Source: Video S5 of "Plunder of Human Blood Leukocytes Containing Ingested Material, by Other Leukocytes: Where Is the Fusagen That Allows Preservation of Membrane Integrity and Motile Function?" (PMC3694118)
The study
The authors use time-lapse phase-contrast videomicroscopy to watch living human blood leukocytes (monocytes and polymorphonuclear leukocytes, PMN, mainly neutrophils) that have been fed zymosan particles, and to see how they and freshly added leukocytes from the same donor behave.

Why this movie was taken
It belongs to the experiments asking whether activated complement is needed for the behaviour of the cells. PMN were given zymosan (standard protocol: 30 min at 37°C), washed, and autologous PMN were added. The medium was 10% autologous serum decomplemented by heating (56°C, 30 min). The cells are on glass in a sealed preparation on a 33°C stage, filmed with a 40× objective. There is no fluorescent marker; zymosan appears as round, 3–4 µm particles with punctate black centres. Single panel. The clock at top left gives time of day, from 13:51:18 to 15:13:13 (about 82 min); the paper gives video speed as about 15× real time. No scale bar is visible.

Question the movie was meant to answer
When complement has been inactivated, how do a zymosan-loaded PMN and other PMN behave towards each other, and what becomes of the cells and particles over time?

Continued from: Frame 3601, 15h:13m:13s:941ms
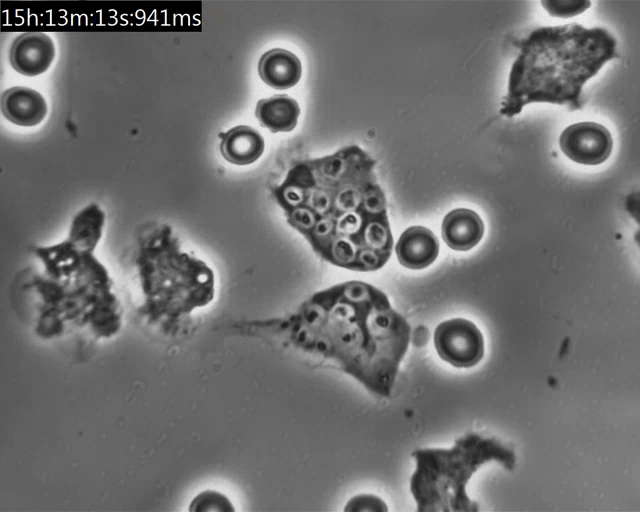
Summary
A neutrophil packed with about twenty zymosan particles attracts other neutrophils in heat-treated serum. They crawl by actin-driven lamellae and retract fibre-trailing tails, probably following a lipid or chemokine signal.

One neutrophil reached the loaded cell before 14:00 and from 14:02 spread along its flank, wrapping a particle that bulged from it. Its own count then rose step by step while the two stayed joined: one clear particle at 14:11, five at 14:18, six by 14:21, eight by 14:26. Between 14:27 and 14:31 three recognizable particles moved from the donor's side into it across a granular bridge. The bridge parted at about 14:33:40, leaving about eleven particles in the newcomer and nine in the donor, so the cargo was divided with little or no loss and no visible bursting.

Other neutrophils touched the loaded cells repeatedly (about 14:19–14:27, 14:34–14:38, and from 14:44 with short breaks to 15:11), then left without visibly taking particles. No neutrophil touched them at about 14:28–14:33 and 14:39–14:43. The newcomer polarized weakly and moved little (14:36–14:43), then met the donor again by 14:48.

The donor's cytoplasm became paler and its particles' halos weaker, yet it still formed a tail. Both loaded cells were unburst and separate at 15:13.

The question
The movie answers this largely for one pair of cells. With serum complement heat-inactivated, neutrophils still approached and contacted loaded cells repeatedly (14:00, 14:24, 14:37), but most contacts were brief. One acquired about half the cargo during some thirty minutes of contact (14:02–14:33). Both loaded cells survived to the end of the 82-minute movie with particles inside, although the donor looked altered (14:55, 15:13).

Whole-cell exchange is visible, but membranes are not: temporary fusion, phagosome transfer and engulfment across a close contact cannot be told apart. Video S4 of the same paper shows a neutrophil taking zymosan from another during similarly prolonged contact, but its caption does not state the serum, so any weakening of attraction here cannot be judged. Heating also does not exclude complement made by the cells or deposited on zymosan during the initial feeding, whose serum is not specified. In other work, held neutrophils no longer reached toward bare zymosan in serum heated to 52°C or more [PMC3551912]. The attraction here therefore probably comes from the loaded cells rather than from complement activation on their cargo.

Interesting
First, particles passed singly through a joined region, keep their halos and were never seen free. Neutrophils hand fungal spores to macrophages in a related way, by tethered phagosome transfer that partly needs dectin-1 [PMC6746390]. I am confident that three particles crossed, unsure how. Differently labelled membranes, cytoplasm and zymosan, with CR3 or dectin-1 blockade, would distinguish phagosome transfer, release and phagocytosis, and transient fusion. Only this prolonged, spreading contact led to visible transfer.

Second, the donor's interior changed while the newcomer's cargo kept distinct halos (14:55, 15:13). Phagosome swelling, nuclear swelling or early damage could explain this. I am confident of the difference, unsure of its cause. Dyes for DNA, acidic compartments and membrane integrity would separate these.

Third, visitors often arrived and left together (departure by 14:29, clustering at 14:52–14:53). This could mean relayed LTB4 with receptor desensitization, both described in swarming [PMC9038224]. My confidence is moderate for the grouping, low for the mechanism; few cells were followed. Tracking many cells with a BLT1 antagonist or LTB4-synthesis inhibitor would test it, using empty neutrophils as controls.

